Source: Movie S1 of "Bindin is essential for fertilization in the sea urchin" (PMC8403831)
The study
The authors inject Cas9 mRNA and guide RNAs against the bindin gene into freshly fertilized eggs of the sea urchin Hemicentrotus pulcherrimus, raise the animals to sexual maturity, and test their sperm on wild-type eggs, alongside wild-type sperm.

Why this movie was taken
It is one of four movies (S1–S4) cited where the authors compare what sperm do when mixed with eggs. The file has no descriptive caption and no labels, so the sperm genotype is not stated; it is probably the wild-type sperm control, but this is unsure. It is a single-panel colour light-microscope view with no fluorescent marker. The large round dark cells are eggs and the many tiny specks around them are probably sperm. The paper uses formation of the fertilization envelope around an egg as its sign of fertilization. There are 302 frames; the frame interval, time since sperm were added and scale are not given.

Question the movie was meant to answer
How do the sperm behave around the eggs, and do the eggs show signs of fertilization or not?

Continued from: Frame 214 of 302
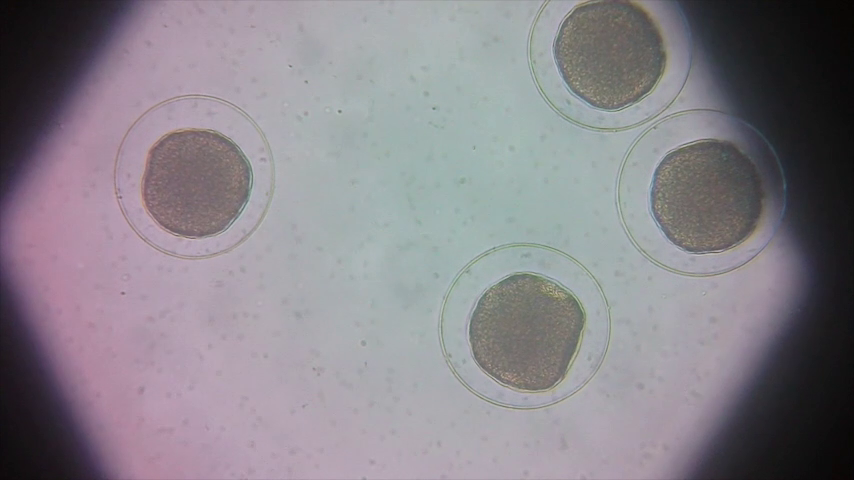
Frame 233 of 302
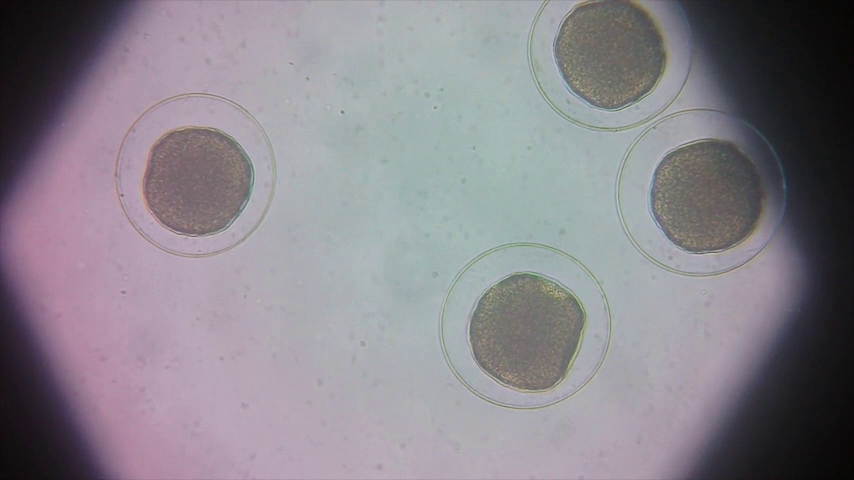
The fertilized eggs show no new response: all four stay uncleaved inside envelopes of unchanged width, and the flat-sided egg keeps its facet without a furrow. Sperm still do not collect on any coat.

On the isolated egg's open-water side, one sperm runs along the envelope's outline at the start of the interval, at about the speed of the free swimmers, and leaves it by frame 218. It glides along the coat without being held, as expected once bindin's binding sites are gone. The slow speck that had been looping over the perivitelline space now leaves its loop and travels along the space for about a seventh of an egg diameter, still without crossing the outline. Its departure shows it was not tethered to one point, which favours a motile sperm confined against the envelope. A blurred speck also comes to rest over the perivitelline space nearby and lingers there. The bump I noted on the flat-sided egg's envelope is no longer distinct by the end, so it gives no support for lasting attachment.

The isolated egg and its envelope keep moving together, but their sideways drift reverses, and specks nearby reverse with them, consistent with slow fluid drift. The long-held dark speck on the opposite side again travels with the envelope.

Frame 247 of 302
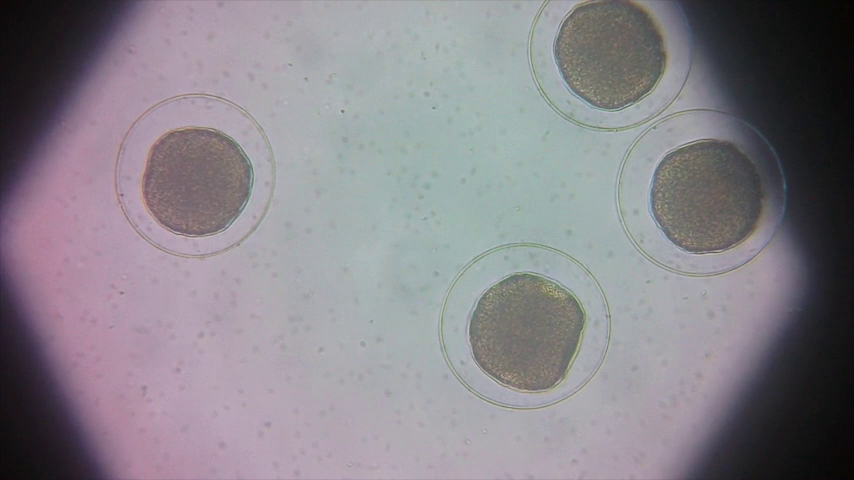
The fertilized eggs show no new response: all four stay uncleaved inside envelopes of unchanged width, and the flat-sided egg keeps its facet. Faint specks, probably sperm, return, thin and return again across the whole water, while the refractile particle between the flat-sided egg and its neighbour holds still. This repeats the field-wide fading, so the denser final frame does not mean that more sperm have arrived.

On the isolated egg's open-water side, the speck that had left its loop moves further along the perivitelline space and then becomes hard to see, still inside the outline. The blurred speck stays just inside the outline, and passing sperm come up beside it and go. In the final frame another dark speck lies close to this egg's envelope, away from the long-held one, and one lies at the flat-sided egg's outline; a single appearance shows neither bindin-mediated attachment nor penetration, and no cluster forms around either.

The isolated egg and its envelope slip back very slightly together, carrying the long-held speck, which fits a wavering fluid drift.

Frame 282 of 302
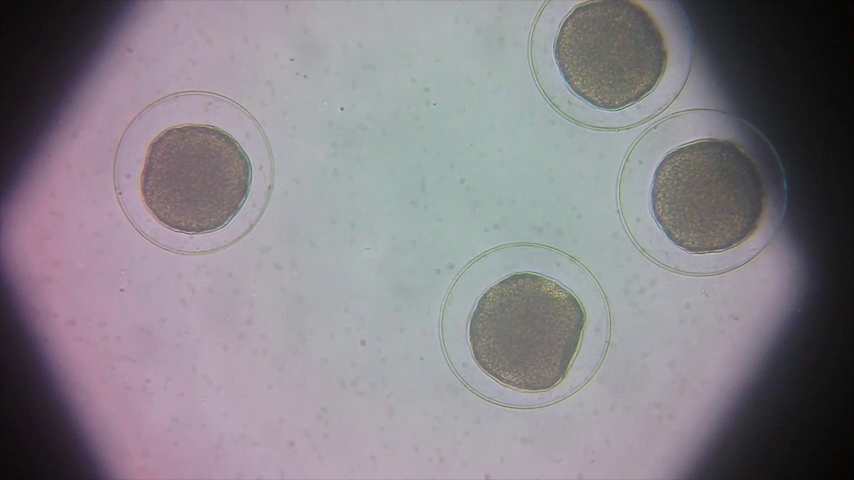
One speck settles against the isolated egg's envelope in this interval. The blurred speck on its open-water side meets the outline at about frame 256, becomes darker, and is still there at the end. This is the longest contact seen so far on that side, and it could be an immotile or weakly moving sperm, or a particle. It is seen at the inner edge of the outline before it overlies it, but depth is unresolved, so neither crossing nor bindin-mediated binding is shown. No other sperm gather around it.

A slow speck also comes back along the perivitelline space toward the place of the former loop. It is probably the same cell that had moved away, although it was too faint for a few frames at the turning point to be certain. It again stays inside the outline.

The fertilized eggs otherwise show no new response: all four stay uncleaved inside envelopes of unchanged width, and the flat-sided egg keeps its facet without a furrow. The isolated egg and its envelope drift by about three hundredths of an egg diameter, with sharper specks nearby moving in much the same direction. The long-held speck on the opposite side travels with the envelope.

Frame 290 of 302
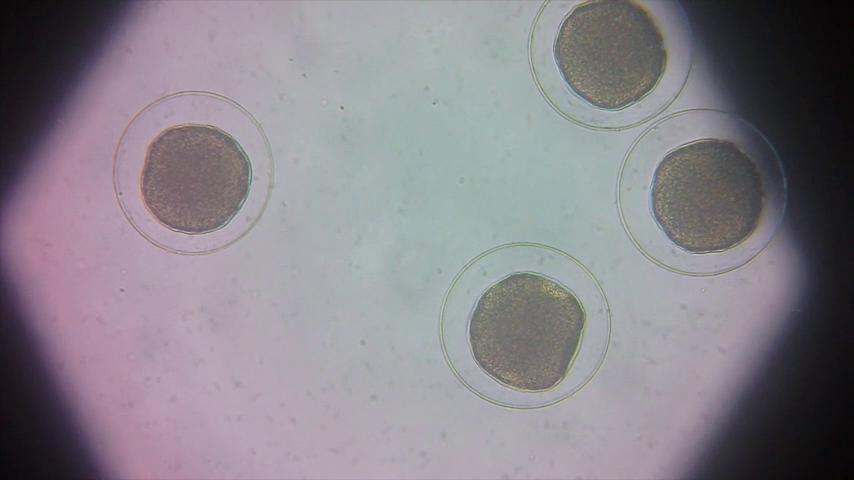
The fertilized eggs show no new response: all four stay uncleaved inside envelopes of unchanged width, the flat-sided egg keeps its facet, and free sperm still do not gather on any coat.

On the isolated egg's open-water side, the speck that settled at the envelope's outline stays there through every frame. A second dark speck, probably a sperm, appears on the outline beside it at about frames 287 to 289 and then fades from view. The pair contrasts one lasting contact with one brief one: brief contact, or a pass above or below the coat, would fit an envelope that no longer offers bindin a usable receptor. The egg hardly drifts now, so a particle lying still in the water at that spot would look the same as an attached one.

The slow speck over the perivitelline space continues its return and nears the egg surface. The long-held speck near the opposite outline stays in place, and no sperm is seen crossing an envelope.

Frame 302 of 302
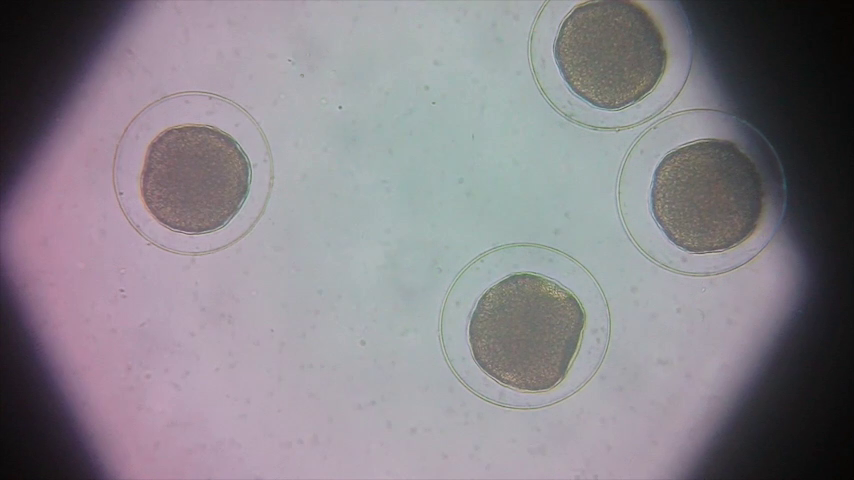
The fertilized eggs end the movie with no new response: all four are uncleaved inside envelopes of unchanged width, and free sperm never gather on any coat. The flat-sided egg's facet has the same shape as at the start, with no furrow.

A dark speck, probably a sperm, sits on this egg's envelope for about six frames from frame 294 and is then no longer distinct. A longer touch without retention would fit a coat with no usable receptor for bindin, though a pass above or below remains possible. On the isolated egg's open-water side, the settled speck is still at the outline in the last frame, so not every contact is brief, but it stays alone. The slow speck over the perivitelline space reaches the edge of the egg and can no longer be followed.

The isolated egg also keeps its long-held speck on the opposite side, still unidentified. Overall, the eggs show completed activation, and the circling sperm around them are not captured in any number. This fits the wild-type control, but the movie never shows the initial bindin-dependent attachment.

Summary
The movie shows sea urchin eggs after activation, not the moment of fertilization. In sea urchins generally, bindin on the acrosome-reacted sperm attaches it to the egg's vitelline layer. Fusion then sets off a calcium wave and cortical granule release. Granule proteases detach the layer and remove sperm-binding sites, water entry lifts it, and crosslinking hardens it into the fertilization envelope.

All four eggs already have fully raised envelopes at frame 1, and these keep their width and round outline to frame 302; on the isolated egg, the envelope diameter changes by less than 1%. No egg cleaves. Throughout, sperm swim in circles about a third of an egg across, nearly all in the same sense, taking about 19 frames per turn. Most touch an envelope for only a few frames. Exceptions are a slow speck that loops over the isolated egg's perivitelline space (about 25 frames per loop, frames 1–210), a speck that settles at its outline (frames 256–302), and a particle that leaves the flat-sided egg's envelope (frames 34–45). The isolated egg drifts about an eighth of its diameter as one unit with its envelope, probably carried by fluid. No frame interval is given, but sea urchin sperm in another species swim at about 240 µm/s in circles about 60 µm across (PMC3628882), just under a second per turn. If these swim alike, the whole movie lasts roughly ten seconds, far too short for cleavage to be expected.

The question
The movie answers this largely. The eggs clearly show the paper's sign of fertilization: all four have raised envelopes from frame 1 to 302. The sperm are motile and circle freely, but they are no denser beside the eggs than in open water. The same imaging can show crowding: in companion movie S3, also unlabelled, eggs without envelopes carry haloes of specks about four to six times denser than the water around them. No sperm visibly crosses an envelope, which fits the loss of binding sites after activation. Initial attachment, fusion and envelope lifting happened before filming, if sperm caused the activation. In related work by some of the same authors, wild-type sperm activate eggs within moments while bindin-null sperm never do, yet swim normally (PMC8566474). The envelopes, not the swimming, therefore point to wild-type sperm. The movie still cannot establish genotype, exclude artificial activation or test bindin's role directly.

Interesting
1. A dark speck loops slowly beside the isolated egg for about eight turns, then moves along the perivitelline space (frames 210–247), and probably the same speck returns (frames 255–290). It turns in the opposite sense to the free sperm, at about a quarter of their speed, and never passes the outline. It may be a sperm hugging a surface that faces the other way, such as the inside of the envelope, slowed by the perivitelline contents; a slow swimmer on the outer face or another microbe is possible. I am confident of the path but not of its identity or depth. Focusing through the envelope with a DNA stain would tell.

2. Two specks stay at the isolated egg's envelope: one from frame 1 to 302, travelling with the drifting egg, and one from about frame 256. They could be sperm lifted away with the vitelline layer, sperm lodged on the coat, or debris. The first moves with the envelope; for the second the egg barely moved, so attachment is uncertain. DNA staining and confocal sections would test this.

3. One egg has a flattened side of the same shape from first frame to last. It could be earlier damage, local cortical contraction or a site of sperm entry. Its cause is unknown. Labelling actin and sperm DNA while filming from insemination would distinguish these.

4. The isolated egg keeps its place within its envelope to within about 1% of its diameter while both drift. The perivitelline contents may couple them as a hydrated gel, although slow motion through simple fluid could look the same. My confidence is low. Gentle micropipette pushing, with and without digestion of the perivitelline material, would test it.

